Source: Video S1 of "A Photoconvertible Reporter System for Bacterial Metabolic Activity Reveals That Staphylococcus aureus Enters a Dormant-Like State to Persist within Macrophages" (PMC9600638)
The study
The authors infect immortalised mouse bone marrow macrophages with S. aureus carrying a photoconvertible reporter, and use it to follow the metabolic activity of the bacteria inside the cells.

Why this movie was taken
To watch the reporter live in intracellular bacteria after photoconversion. The strain is S. aureus SH1000 pKikume, which makes mKikumeGR. This protein is green when newly made and is switched irreversibly to red by violet light, so red marks protein present at conversion and green marks unconverted or newly made protein. The macrophages carry no stated label of their own in this movie. Widefield time-lapse, 20x dry objective, red and green channels overlaid in a single panel; the methods give conversion on the microscope as 1 min of 436 nm light. The printed clock runs from 0 to 30 min over 16 frames (about 2 min apart if evenly spaced). Scale bar 50 µm. The time after infection is not stated.

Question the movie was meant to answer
After photoconversion, what happens over time to the red and green signal of the bacteria and to their number, and is it the same everywhere in the field?

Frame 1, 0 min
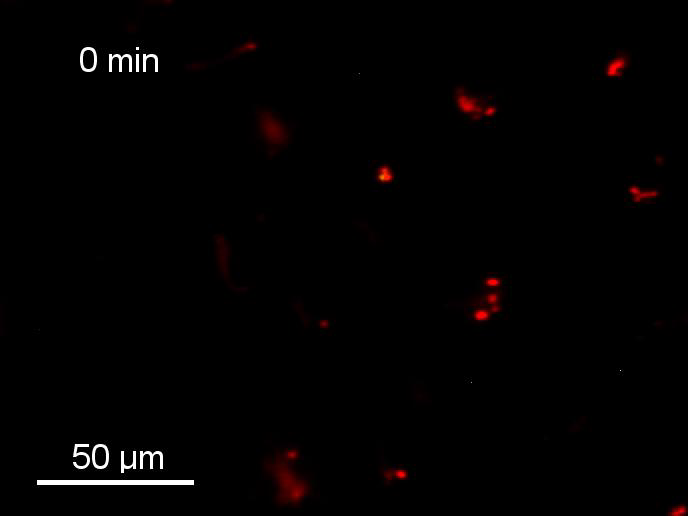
Each macrophage that has engulfed *S. aureus* holds the cocci in phagosomes, where acid, oxidants, proteases and limited nutrients normally restrain them; some bacteria die, some persist with little metabolism, and some go on growing. mKikumeGR helps separate these fates. Violet light cuts the protein's backbone beside the chromophore and converts it irreversibly, so the converted pool can only be diluted by division, degraded, lost or bleached, while unconverted signal can reappear only if a bacterium still transcribes, translates and matures new protein. The next 30 min therefore test which bacteria still make protein.

Now the population is at its reset point: almost all detectable reporter is in the converted form. One compact cluster near the centre of the field also carries unconverted signal, either because conversion was incomplete or because its bacteria are already making protein; a single frame cannot tell these apart. The bacteria lie in scattered groups, some as separate compact foci a few micrometres across, which probably each hold several unresolved cocci in one or more phagosomes. Other patches are dim, diffuse or elongated, and could be bacteria out of focus, reporter released from damaged bacteria, or macrophage autofluorescence. The macrophages are unlabelled, so their outlines, and the intracellular position itself, are inferred.

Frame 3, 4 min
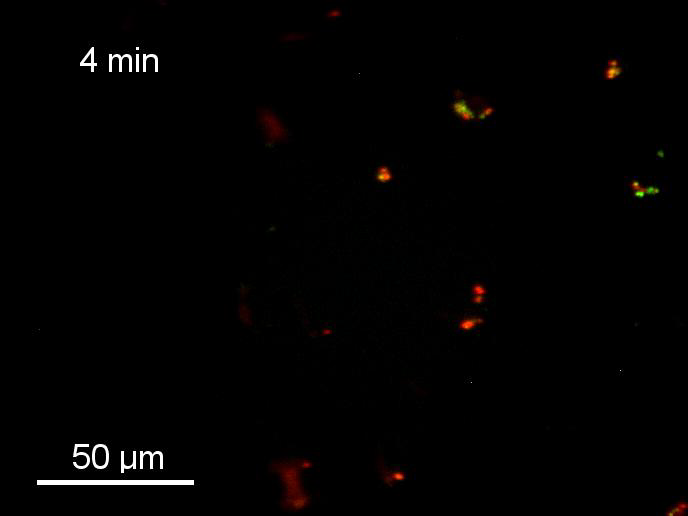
Some bacterial groups regain unconverted mKikumeGR within 4 min, while others barely do, so the population is already splitting. By 4 min it makes up about half the signal in the cluster near the right edge and about a third in two groups above it, but less than a fifth in the foci right of centre. The central cluster doubles its unconverted signal from a higher start, so incomplete conversion alone does not explain it.

Related photoconvertible proteins mature with a half-time near 90 min (PMC2838829), so the earliest signal is probably mostly reporter translated before the violet pulse whose chromophore has since matured. Recovery from a light-induced dark state, or a shift in phagosomal pH, could add to it. A faint haze also begins to appear, but it cannot explain the differences between groups.

Converted signal weakens by a fifth to a third in most groups, and also in the diffuse patches, which gain almost no unconverted signal. That is too fast for dilution by division; bleaching, loss or focus is likelier.

Along the upper edge a converted focus travels about 29 µm, with a diffuse streak following it, probably a fast-moving host cell carrying its bacteria.

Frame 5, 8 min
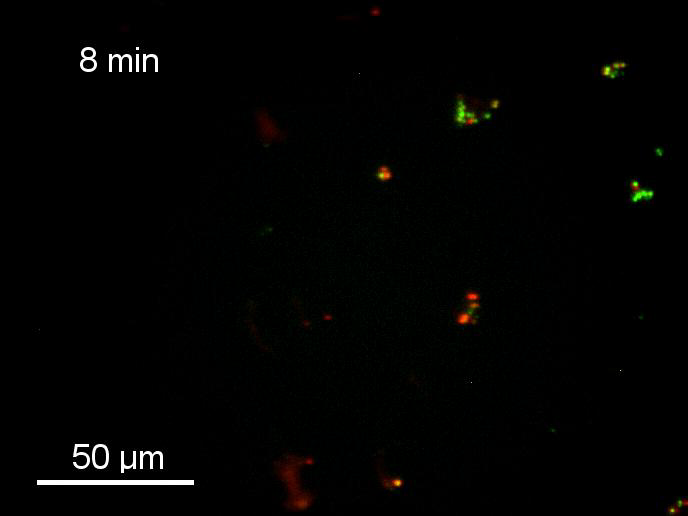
The active groups keep gaining unconverted mKikumeGR and the gap to the less active ones widens, as expected if some cocci are still translating reporter or maturing recently made reporter. In the right-edge cluster and the large group above and left of it, unconverted signal now dominates most resolved foci; the upper-right group follows, reaching about half. The central cluster gains only about a quarter, and the foci right of centre stay mostly converted, with only weak unconverted spots between them.

Neighbouring foci within one group also differ, so activity probably varies between individual bacteria or phagosomes, not only between host cells.

Converted signal falls by 14 to 34% in the active groups over these 4 min, while the isolated converted foci hold theirs. That argues against uniform bleaching as the sole cause. The central cluster and the upper-left diffuse patch also fade, with little or no gain of new signal, so converted signal can be lost without visible synthesis, through local loss, degradation or focus; division is still too slow to dilute it this far. The extra separate spots probably reflect rearrangement and sharper focus, so they are not yet evidence of replication.

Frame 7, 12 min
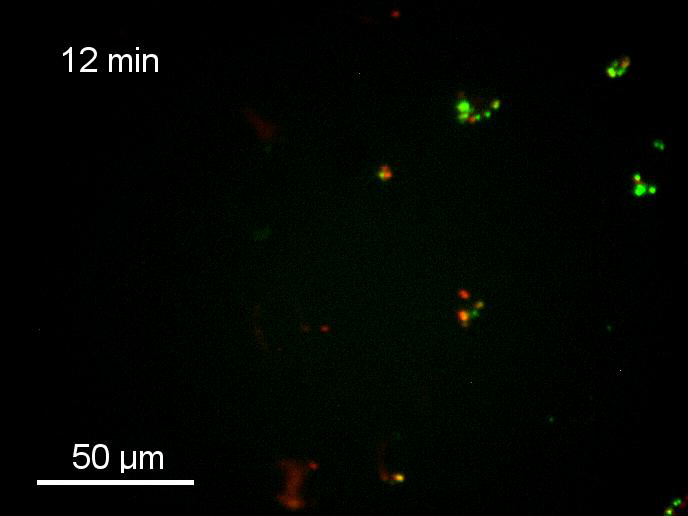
Active bacteria keep gaining unconverted mKikumeGR while the hosts rearrange them. Over these 4 min it rises by about half in the large upper and upper-right groups and by about a quarter in the right-edge cluster; it about doubles in the mixed focus near the bottom and in a group cut by the field's edge. Background haze jumps between 10 and 12 min without a matching jump in the foci, so the gain probably reflects continued synthesis or maturation.

In the right-edge cluster, a row of unconverted cocci gathers into one bright clump with two foci beside it, and the left side of the large group above compacts similarly. Phagosomes moving or fusing, or the macrophage changing shape, could do this. Stacked cocci add their light, so a brighter clump does not by itself show faster synthesis. Resolved foci become fewer, so there is still no evidence of replication.

One converted focus persists among unconverted neighbours in the large group, strengthening the case for differences between individual bacteria or phagosomes. The central cluster gains about a fifth, and the two brightest foci right of centre remain mostly converted, so those bacteria are probably making less reporter, though they need not be dead; the outlying focus beside them is becoming mixed.

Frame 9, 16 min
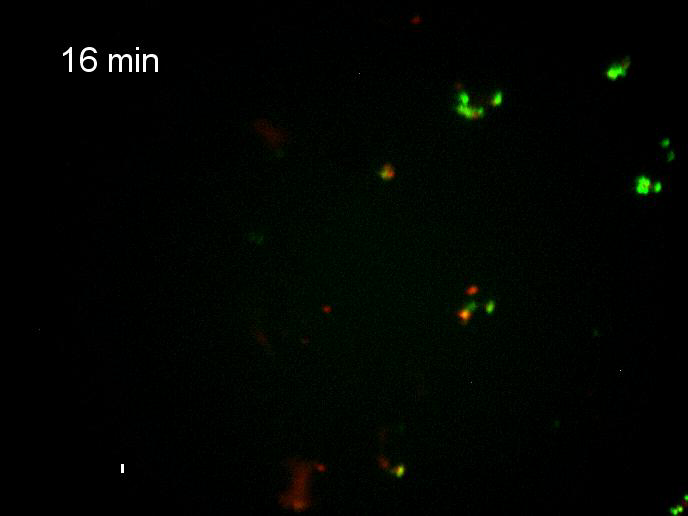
More bacteria now shift toward unconverted mKikumeGR, including some in a group that had looked slow. Right of centre, the outlying focus goes from mixed to mostly unconverted over 4 min, its unconverted signal about doubling, while two neighbours stay mostly converted. It can be followed from step to step, so this is a change within one focus rather than foci changing places. It fits late or slower reporter synthesis or maturation in some bacteria. The upper-right group loses about 40% of its remaining converted signal, and the mixed focus near the bottom shifts modestly; the central cluster loses about a fifth of its converted signal without gaining new signal.

The right-edge clump opens into separate foci and then regathers, so stable phagosome fusion is unlikely to explain its earlier compaction. Foci separating and merging this way, with slight blurring, still do not show division.

*S. aureus* cannot swim, so the isolated converted foci, which shift about 6 µm, are probably carried by moving macrophages or their phagosome traffic. Transport therefore continues even where the bacteria make little detectable new reporter.

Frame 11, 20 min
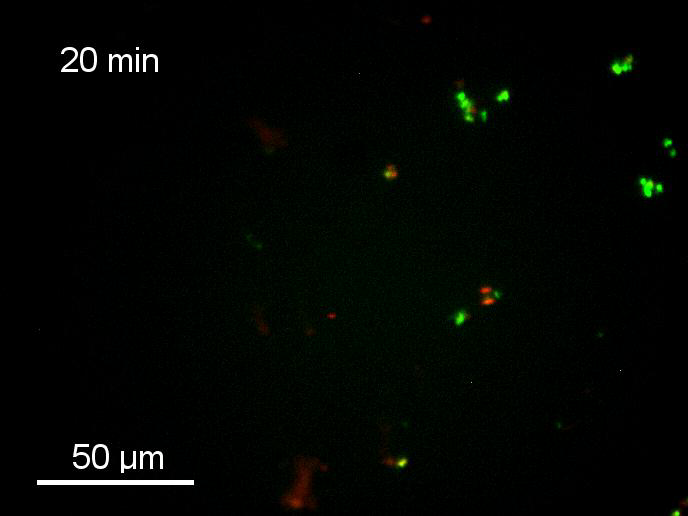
Most active groups now level off, while transport mixes bacteria in different states. Right of centre, an unconverted focus and a converted focus appear to pass each other in opposite directions, by roughly 10 and 9 µm. Each keeps its reporter state while the other converted focus moves beside its partner, and the unconverted one brightens by about 40%, so it is probably still making or maturing reporter. Movement in opposite directions cannot be simple drift of a whole cell. Probably the phagosomes move independently within one macrophage, or belong to different cells; without a membrane label these cannot be separated.

The converted pair has stayed bright for 20 min, so converted protein can persist with little visible synthesis. The central cluster still holds both states side by side.

In the active groups above and at the right edge, clumps open into more resolved foci with strong unconverted signal. Rearrangement and sharper focus can explain this, so division remains possible but unproven.

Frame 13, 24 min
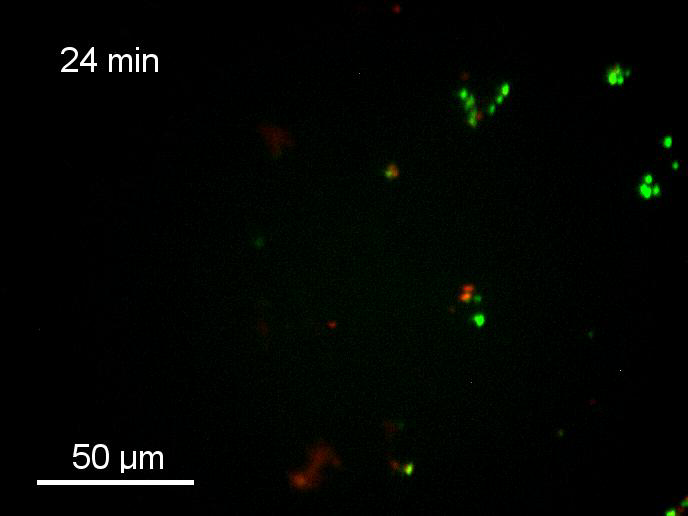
Most reporter states hold while the hosts keep moving their cargo. Right of centre, the strongly unconverted focus reverses and travels about 9 µm toward the converted pair in 2 min. It then shifts back as the pair and their weak companion also move. That joint drift favours one macrophage carrying phagosomes in different states, rather than separate hosts, though close contact between cells remains possible. The lower converted focus looks most mixed when its bright neighbour touches it, so overlapping light adds to this. Weak unconverted signal was there before the contact and remains with the neighbour 8 µm away, so the focus probably holds a little unconverted protein, unless its weak companion supplies the light.

The small group above the right-edge cluster brightens by about 70%, through continued synthesis or maturation, or better focus. In the large upper group, the foci on one side line up as a row of three, and in the right-edge cluster clumps spread and regather. These look like rearrangements of existing cocci, not divisions.

The cell-sized diffuse patch near the bottom reshapes and shifts, which suggests a living macrophage with autofluorescence or dispersed converted reporter rather than debris.

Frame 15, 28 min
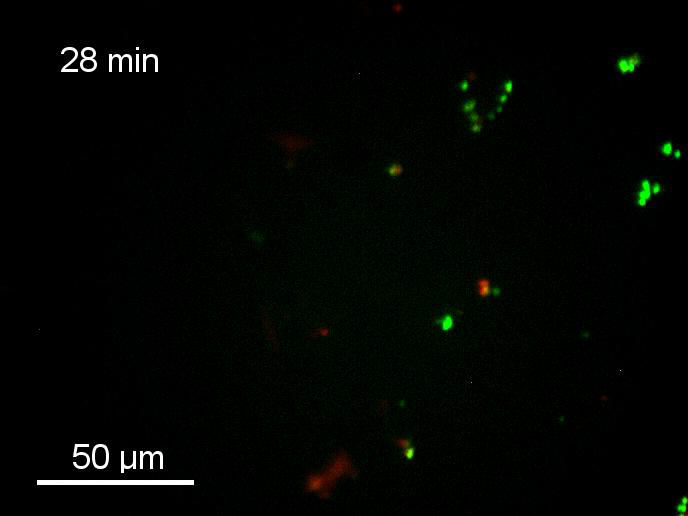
Reporter states hold in most bacteria, while host transport pulls active and inactive ones apart. Right of centre, the strongly unconverted focus moves about 10 µm away within 2 min, then nearly stops; the converted pair and its weak companion drift the other way together by about 6 µm. So only those three now behave as one cargo, which weakens my case that a single macrophage also holds the bright focus. The lower converted focus still looks mixed with that neighbour about 16 µm away, so it may hold a little unconverted protein, or receive light from the weak companion.

In the large upper group, a row of three foci resolves into four, the newest ones dim. One division is possible, but separation or focus explains this as well, and elsewhere foci merge. As this group spreads, its unconverted signal falls by about a quarter while the right-edge and upper-right groups hold theirs; some cocci may be leaving the focal plane, though local loss or bleaching is possible. Its lingering converted focus fades too.

The diffuse patch near the bottom shifts about 5 µm as a unit, again suggesting a moving macrophage.

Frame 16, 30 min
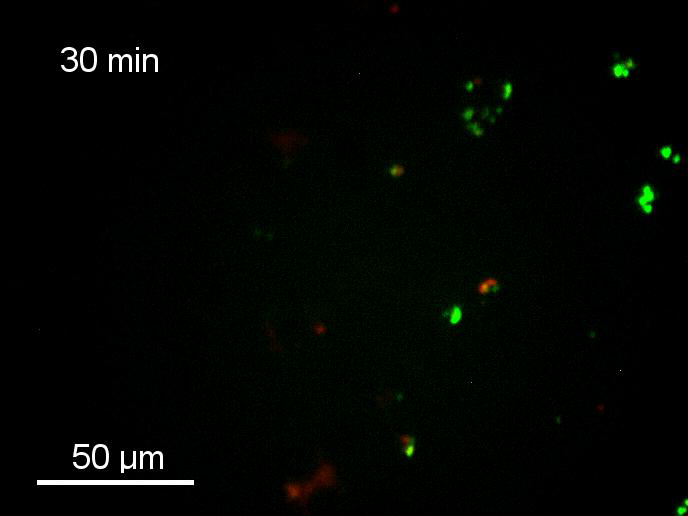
The movie ends with a mixed population: in the upper-right, large upper and right-edge groups the cocci carry mostly unconverted mKikumeGR, while other bacteria still hold mostly converted protein. Continued reporter synthesis or maturation in only some bacteria best explains this, though the converted ones need not be dead.

Over these last 2 min, host transport again dominates. The right-edge cluster's separate focus joins its chain, leaving about four lobes from four foci. In the large upper group, two bright foci in the row merge into one elongated focus while a faint one appears nearby. This weakens the case for division there, and 30 min shows no convincing rise in number.

Right of centre, the converted pair turns and its weak companion tucks against it, as if the three share a phagosome or neighbouring ones; the strongly unconverted focus returns about 4 µm toward them. The diffuse patch near the bottom moves about 7 µm and narrows in the middle, probably a crawling macrophage.

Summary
Macrophages hold the engulfed *S. aureus* in phagosomes, which restrain the bacteria unevenly. Violet light converts the existing mKikumeGR, so later unconverted signal mainly reports synthesis or maturation of new reporter. At 0 min almost all reporter is converted, except in part of the central cluster. By 4 min some groups regain unconverted signal. By 8 min it dominates most of the large upper and right-edge groups, and by 12 to 16 min the upper-right group. The pace is too fast for synthesis from scratch alone: related proteins mature with a half-time near 90 min (PMC2838829), so maturation of recently translated protein probably dominates early. The lower group responds more slowly: its main focus is mixed at 8 min and mostly unconverted by 24 min. Right of centre, one focus turns from converted to strongly unconverted, mostly between 12 and 22 min, beside a pair that stays mostly converted to 30 min. After about 16 min the large groups level off, and the large upper group loses about a third of its unconverted signal after 20 min, perhaps through focus. Throughout, foci cluster, separate and travel, probably carried by the hosts; one runs about 29 µm in the first 4 min. Converted signal also fades in the central cluster and upper-left diffuse patch, so its loss does not require visible synthesis.

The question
The movie answers this partly. It is clear that the response is not the same everywhere. From 0 to 8 min converted signal falls by about 40 to 55% and unconverted signal rises strongly in the upper and right-edge groups. The central cluster loses about 30% of its converted signal with a small gain, and the converted pair changes least. By 30 min active groups are mostly unconverted and keep less than about a fifth of their converted signal, while other bacteria remain converted or mixed. Bacterial number is not resolved. Foci split and merge (16, 24, 30 min), and the small spot above the right-edge cluster resolves as two by 12 min, but separation explains this as well as division. Saturated foci, and a background that rises until 18 min and then falls, limit intensity comparisons, and low activity does not prove death.

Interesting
1. Converted signal falls most in the groups that gain most unconverted signal, while an isolated focus left of centre keeps almost all of its own for 30 min. Uniform bleaching cannot explain that, if this focus is reporter rather than autofluorescence. But the central cluster loses about three quarters with little gain, so the association is incomplete. Active bacteria might degrade old reporter, or their surroundings might quench or bleach it faster. I am fairly sure the loss is uneven, not of its cause. Blocking translation with a bacteria-specific inhibitor, alongside fixed and repeated-exposure controls, would separate turnover from optical loss.

2. Right of centre, converted and unconverted foci pass, approach and separate by about 10 µm within minutes. One macrophage may move phagosomes in different states independently, or two hosts may be in contact. The movement is clear, the compartment unknown. Membrane and LAMP1 labels, with nocodazole to remove microtubules, would test this.

3. Diffuse converted patches, one cell-sized, change shape and one shifts; a streak also follows the fast-moving focus along the upper edge. They could be macrophages carrying reporter from digested bacteria, or host autofluorescence. I am moderately confident that the moving ones are living cells, but unsure of the signal's source. Macrophages with reporter-free bacteria, spectral imaging and a bacterial wall label would distinguish these.

